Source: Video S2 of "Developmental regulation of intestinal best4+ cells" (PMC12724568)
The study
The authors use zebrafish larvae to study how best4+ cells, a recently described intestinal epithelial cell type, develop, and build reporter lines to follow them live.

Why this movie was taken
It is part of the live lineage tracing. Anaesthetised larvae carry two reporters: atoh1b-2A-mGreenLantern, a knock-in that labels secretory progenitors with a long-lived green protein, and best4:mApple, which labels best4+ cells. The colour key is not given for the movie; most likely green is mGreenLantern and magenta is mApple, so overlap would look white. Grey appears to be transmitted light. The large green areas are not explained in the paper. Single panel, a long stitched view along the gut, confocal. The printed clock runs from 00:00 to 05:20, read as hours:minutes, so about 20 min per frame (the methods say 15 min). Exact larval age and scale are not stated for this file.

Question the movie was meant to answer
Which cells along the gut carry each reporter, and does the signal of either reporter in individual cells change over time?

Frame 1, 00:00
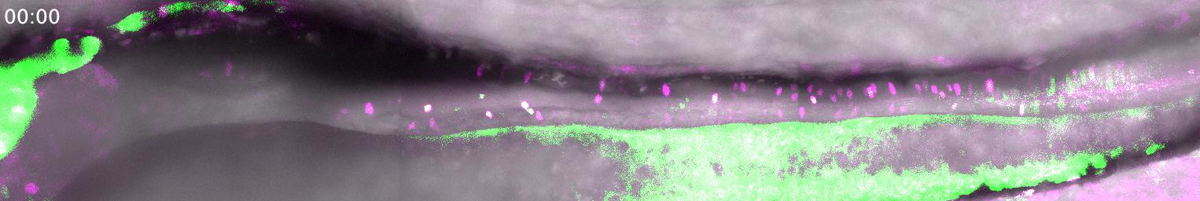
The gut of a zebrafish larva is a single-layered epithelial tube, here lying above what is probably the yolk and its extension. Most of its lining is absorptive enterocytes, with scattered secretory and best4+ cells. In vertebrate guts, Notch signalling between neighbours generally keeps most progenitors absorptive, while cells that escape it switch on atoh1-family factors and become secretory progenitors. Human BEST4+ cells are thought to handle ions and pH, using the bestrophin anion channel.

The experiment asks whether best4+ cells pass through an atoh1b-expressing state. Because mGreenLantern is long-lived, it can persist after atoh1b shuts off, so a cell carrying both reporters would suggest such a history.

At the start, best4+ cells are already established: mApple marks separate, single cells, sparse toward the presumed anterior and denser farther back along the gut. A few cells in the anterior and middle stretch appear to carry both reporters, as if mApple had come on while mGreenLantern remained; the brightest has a smaller dual-signal cell against its ventral, tailward side. Most best4+ cells show mApple alone, so they either lost mGreenLantern or never had detectable levels. The reverse state is present too: in the middle gut, a small cell lying between and ventral to two bright best4+ cells carries mGreenLantern with barely any mApple, as a secretory progenitor might. Some columnar shapes far back look similar but lie among speckle.

The broad mGreenLantern-channel signal over the yolk region and at the anterior end, enlarged here, is continuous and saturated rather than cell-like. It may be autofluorescence or another tissue, so I would not count it as progenitors. One frame cannot show the order of expression.

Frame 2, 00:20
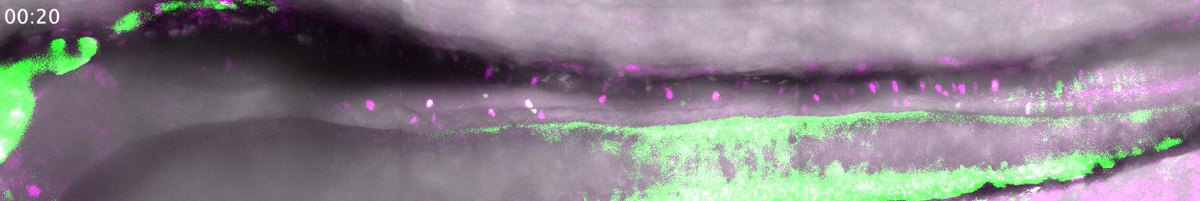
The best4+ cells probably did not change identity over these 20 minutes. Along the middle and posterior gut, most mApple-labelled cells dim together, and several nearly vanish, while the brightest keep the same arrangement, those far back edging slightly tailward. Neighbouring cells are unlikely to shut off best4 in such unison, and fluorescent proteins of this kind usually last many hours, so switching off the gene would not clear mApple this fast. The mGreenLantern-channel signal over the presumed yolk extension recedes at the same time, which points to a shared cause: a focal shift or early bleaching. Fainter cells therefore may still be present.

In the anterior gut, a close group of cells still appears to carry both reporters, so that overlap holds up. In the middle gut, a best4+ cell that looked nearly white now shows mainly mApple, and the mGreenLantern-only cell beside it loses more than half its signal. That is too fast to read as loss of a long-lived protein or as atoh1b shutting off, and the loss in both cells fits the same shared cause. The earlier overlap there may well have been real: strong mApple alone is an unlikely source of it, since the brightest best4+ cell nearby had no such pale tint.

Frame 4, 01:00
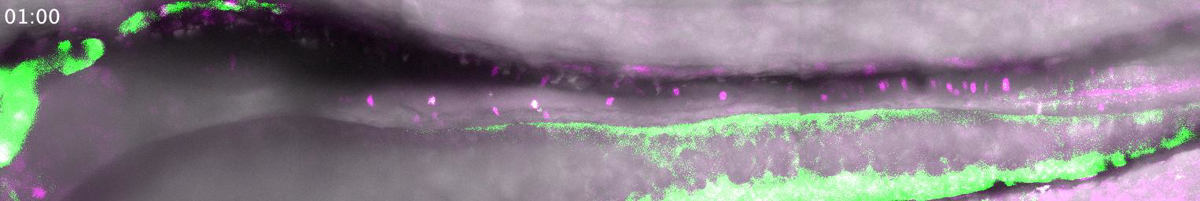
The best4+ cells hold their identity over these 40 minutes. The brighter mApple-labelled cells can be matched one to one, with no clear division, loss or new best4+ cell. From the middle gut backward they shift slightly toward the tail in unchanged order, while the most anterior one barely moves. That suggests the gut is being carried or slightly stretched, by larval growth or drift, rather than cells migrating individually.

The mGreenLantern channel behaves differently. A faint cell with signal in that channel but no clear mApple, beside a best4+ cell in the middle gut, almost disappears, and that best4+ cell loses its pale tint. The yolk-extension signal keeps receding too. Since mApple in the same spot stays sharp, bleaching now explains this better than the focal shift I offered earlier, and these losses should not be read as atoh1b shutting off. In the anterior group, the brightest cell still carries both signals, supporting persistent overlap there, though its companions have faded.

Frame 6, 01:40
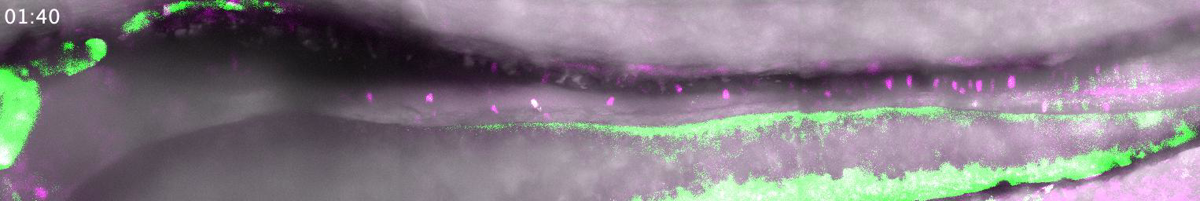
The best4+ cells keep their identity and their neighbours: the clear mApple-labelled cells keep their order, with no convincing division, loss or new cell. The posterior cells move a little farther tailward, while the two most anterior cells stay put or edge toward the head. This widening gap favours slight lengthening or straightening of the gut over drift of the whole larva. Growth could do this, but so could relaxation in the mount.

The brightest dual-signal cell still carries both reporters, so its overlap is robust. The best4+ cell farther forward loses its pale centre but keeps mApple. Meanwhile the anterior mGreenLantern-channel tissue thins to speckle at its dimmest parts, its bright cores hold, and the yolk-extension edge continues to fade. Dim areas dropping out first fits bleaching toward the detection limit, so mApple-only cells may still hold undetected mGreenLantern. It gives no evidence that atoh1b expression is changing.

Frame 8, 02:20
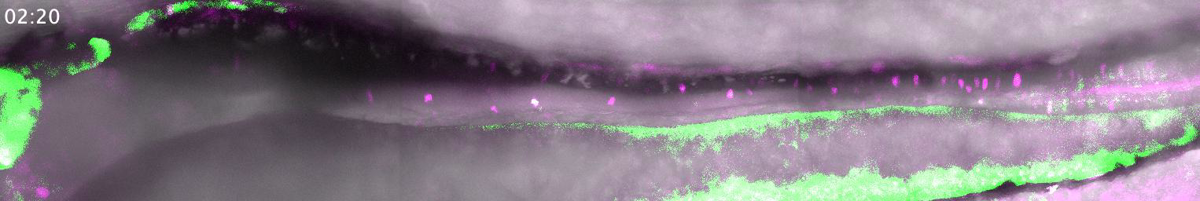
The best4+ cells still keep their identity and order, with no convincing division or loss, so what changes is mostly the gut that carries them. Cells from the anterior stretch through the dual-signal cell barely move, cells in the middle gut move progressively farther tailward, and those behind them shift together as a block. This pattern places the lengthening in the middle gut. Peristalsis should come and go, so this slow one-way shift is more likely growth, straightening or relaxation in the mount.

The dual-signal cell keeps both reporters. In the middle gut, the small cell that began with mGreenLantern alone becomes faintly visible again in that channel, strongest at 02:00, perhaps with a trace of mApple. Bleaching alone cannot produce a gain, so tissue probably also moves through focus; renewed expression is possible but unproven. A dim best4+ cell without mGreenLantern also appears at 02:00, just tailward of a bright one. It comes up within one 20-minute step, which favours movement into focus over best4 switching on.

The foremost best4+ cell fades to a faint streak while the next one stays bright, so a local tilt or focus change is likelier than best4 shutting off. Far back, one best4+ cell turns paler, but it lies among speckled mGreenLantern-channel signal, so I would not call this atoh1b activation.

The large anterior mass now opens gaps, so its bright signal is not holding everywhere, as I had suggested; uneven bleaching could contribute.

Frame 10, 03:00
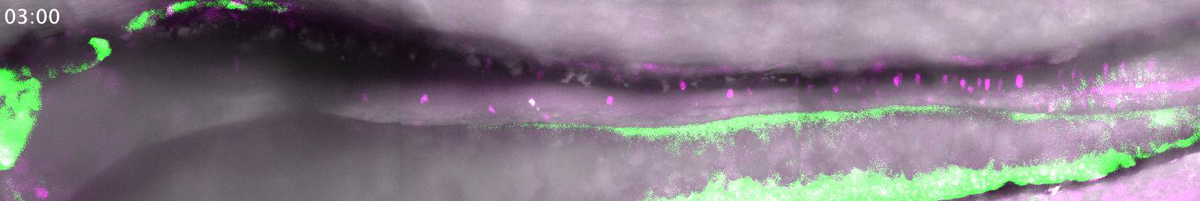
The best4+ cells again keep their identity and order, and their anchoring tissue has nearly stopped lengthening. The posterior group, which had moved tailward as a block, now hardly shifts, and the middle-gut cells hold still. From the dual-signal cell forward, cells edge slightly headward, the foremost moving most, so the little remaining stretch lies in the anterior gut. A slowing shift that changes place fits the gut settling or relaxing in the mount better than steady growth, though slow gut contraction could also contribute.

The dual-signal cell still carries both reporters, consistent with an atoh1b-expressing past, but its mApple was present from the start, so the order remains unseen. The foremost best4+ cell persists as a faint streak. Far back, the best4+ cell that had turned paler loses much of that tint, so it was not a sustained atoh1b activation.

Near the anterior mass, the dimmest mGreenLantern-channel patch disappears gradually while the brightest neighbour remains, again favouring bleaching over regulated loss.

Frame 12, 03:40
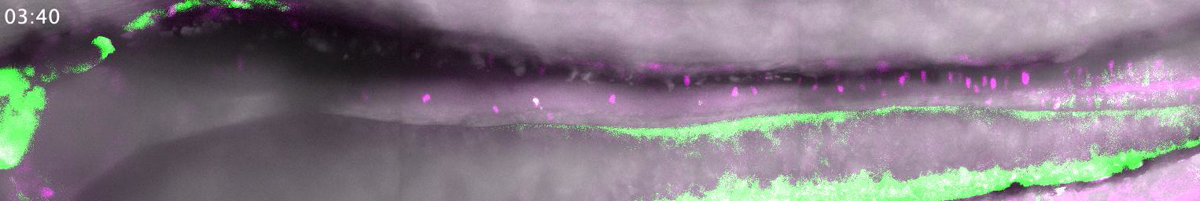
In the middle gut, the small cell that began with mGreenLantern and barely any mApple now appears to carry both reporters. Its mApple has roughly doubled since 03:00 and its mGreenLantern-channel signal has also risen, so part of the gain is probably movement into focus. But the cell had little mApple when its mGreenLantern was brightest at 00:00, and the bright best4+ cell beside it does not brighten now, so best4 switching on in a cell with an atoh1b-expressing past is a real candidate. Identity rests on its steady place between the same two best4+ neighbours, because it was barely visible for part of the time between.

The other best4+ cells keep their identity and order, but the gut holding them moves again. From the dual-signal cell backward, most cells shift tailward in similar steps, and the next bright cell forward follows slightly. The anterior mass moves tailward too, which suggests drift or body flexing contributes, so the gut had not simply settled to a stop.

Beside a bright best4+ cell, the dim neighbour seen earlier now shows clear mApple. It has no detectable mGreenLantern, so it shows no atoh1b-to-best4 transition.

The dual-signal cell still carries both reporters. Near the anterior mass, a dim mGreenLantern-channel patch strengthens while others break up, so bleaching alone does not explain those changes.

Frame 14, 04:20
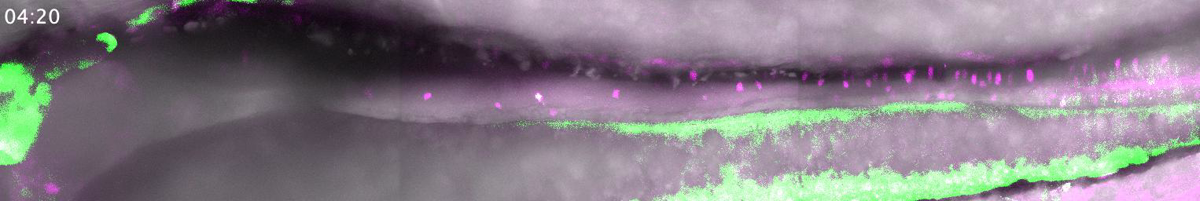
The middle-gut cell that began with mGreenLantern now holds clear mApple with weaker mGreenLantern, so it keeps its apparent dual state while the balance leans toward best4. Its mApple is no higher than at 03:40, so accumulation is not smooth, and small depth changes probably still affect it.

The best4+ cells keep their identity and order, and the tissue around them still deforms gently. The most anterior clear mApple-labelled cell barely moves, the dual-signal cell shifts slightly, and cells farther back move more, so the gut again lengthens between anterior and middle regions. The anterior mass also moves tailward, which whole-larva drift alone cannot explain. Body flexing or relaxation of the mounted tissue probably contributes.

The mApple-only neighbour farther back keeps its signal, but several dim posterior cells also become clearer, including ventral ones in positions where cells were seen at 00:00, and the signal along part of the yolk-extension boundary strengthens. Shared brightening across tissues favours movement into focus over best4 switching on for these cells.

The dual-signal cell retains both reporters. A small mGreenLantern-channel patch beside the anterior mass vanishes within 20 minutes while nearby patches persist. Such quick, local loss fits tissue leaving the focal plane better than protein turnover.

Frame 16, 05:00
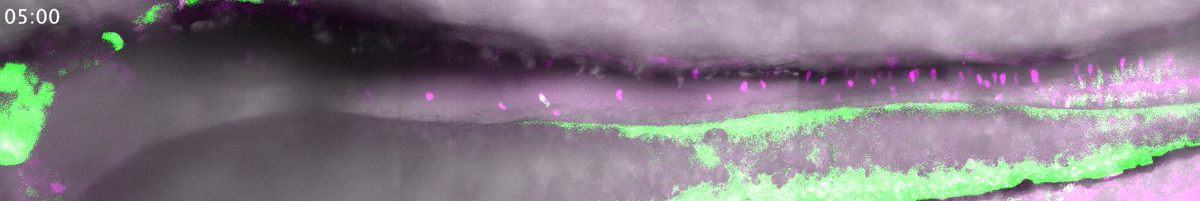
The strongest sign of a cell entering the best4 state comes now, in the middle gut: the cell that began with mGreenLantern alone gains mApple stepwise, roughly doubling since 04:20, while the bright best4+ neighbour beside it holds steady and its own mGreenLantern stays weak. Depth alone would be expected to raise both signals, and bleaching cannot raise mApple, so accumulation of the best4 reporter is the likelier reading. A second cell replacing it at the same spot remains possible.

The best4+ cells still keep their identity and order, carried tailward almost entirely in the first 20 minutes. The foremost clear cell moves about half as far as those behind it, and the anterior mass shifts tailward too. A brief step followed by near-rest suggests a small posture or mount adjustment rather than steady growth.

The dual-signal cell retains both reporters and appears elongated, with a pale extension pointing ventrally and tailward. A smaller dual-signal cell has lain in exactly that place since 00:00 and had become very faint, so this is most simply that companion coming back into view, not a division.

A broad mGreenLantern-channel patch appears within the yolk extension, among rounded dark areas that may be yolk globules. Speckle also strengthens around the posterior best4+ cells. Neither is confined to single cells, so neither shows atoh1b activation, and bleaching alone cannot produce such gains.

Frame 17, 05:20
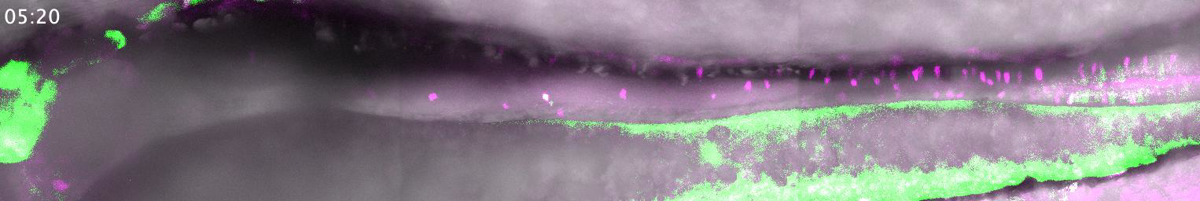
The best4+ cells end the movie with the same identity and order, and the whole larva now seems to drift slightly tailward. The foremost clear mApple-labelled cell, the cells behind it, the yolk globules and the anterior mass all shift by similar small amounts, unlike the earlier uneven stretching. The near-rest I described last time was therefore only a pause.

The middle-gut cell that began with mGreenLantern alone holds the mApple it gained, now as a compact spot with only weak mGreenLantern. It is the movie's one candidate for a cell going from the atoh1b reporter to best4.

The dual-signal cell keeps both reporters, and the pale extension beside it again resolves into a separate small spot. It is the companion cell that lay there at the start, so it needs no division to explain it. Dim mGreenLantern-channel patches beside the anterior mass come and go, as before.

Over 5 hours, then, persistent overlap is compatible with an atoh1b-expressing past, and one middle-gut cell appears to make the transition. Because that cell was near the detection limit between about 01:00 and 03:20, the case is suggestive rather than proven.

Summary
The zebrafish gut is an epithelial tube in which scattered best4+ cells sit among absorptive enterocytes. In vertebrate guts, Notch signalling generally limits how many progenitors adopt the atoh1-dependent secretory route; zebrafish best4+ cells have been proposed to form within that branch, using a later round of Notch signalling (PMC12724590). Here best4+ cells are already established at 00:00, sparse anteriorly and denser farther back. The brighter ones keep their identity and order to 05:20, with no convincing division or loss.

One bright anterior cell carries both reporters throughout, with a smaller dual-signal companion beside it that fades and returns. Other overlaps fade between 00:20 and 02:20, too soon to read confidently as turnover of a long-lived protein. In the middle gut, a cell that starts with mGreenLantern and barely any mApple shows both at 03:40 and mainly mApple by 05:00.

The gut stretches, mainly in its anterior and middle parts, by about 8% between a front and a rear best4+ cell over the movie. Movement slows by 03:00, then resumes in uneven tailward steps. Posture, relaxation in the mount or growth could contribute. Many mApple cells dim together by 01:00, and some posterior ones return by 04:20, which points to depth or bleaching more than gene regulation.

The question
Largely answered for which cells carry each reporter, suggestively for change. If the presumed colour key is right, most visible best4+ cells carry mApple without detectable mGreenLantern. One anterior cell and its small companion carry both from 00:00, so the order there is unseen. A few cells, clearest in the middle gut, start with mGreenLantern and little or no mApple.

One of these changes. Its mApple rises from barely detectable to clear by 03:40 and roughly doubles again by 05:00, while its mGreenLantern ends far below its starting level and the bright best4+ neighbour stays roughly steady. Bleaching can explain the mGreenLantern loss but not the mApple gain, and depth alone does not explain why mApple was weak when mGreenLantern was brightest. This is the movie's candidate for an atoh1b-to-best4 transition. It rests on position between two neighbours, because the cell was near the detection limit from about 01:00 to 03:20. Another mApple-only neighbour that appears at 02:00 comes up abruptly and is better explained by focus.

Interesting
1. Best4+ cells are denser in the posterior half of the imaged gut than in the anterior. This could reflect regional specification or survival, or simply which gut wall lies in focus. I am moderately sure of the pattern in this view. Counting best4+ cells per epithelial nucleus in whole cleared guts, across ages, would test it.

2. The bright dual-signal cell has a close companion from the first frame, which carries relatively more mGreenLantern. They could be sisters at different stages or independently specified neighbours. I am confident the companion is not a division product formed during the movie, but unsure of kinship. Sparse clonal labelling with a membrane marker and full z-stacks would distinguish these. In the study's companion recording, with each reporter shown separately, a gut cell holds mGreenLantern while its mApple climbs about fivefold over roughly a day, so a longer recording here could show whether this companion follows.

3. The yolk-extension signal retreats and later partly returns, with a broad patch at 05:00 and 05:20 among possible yolk globules. A broad area below the gut, probably yolk, is also very bright in the mGreenLantern channel of the companion recording. It could be autofluorescence, or yolk or its surface layer moving through focus. I am fairly confident it is not epithelial progenitors, but unsure of its source. Imaging reporter-negative siblings with spectral unmixing, plus atoh1b in situ hybridisation, would test this.

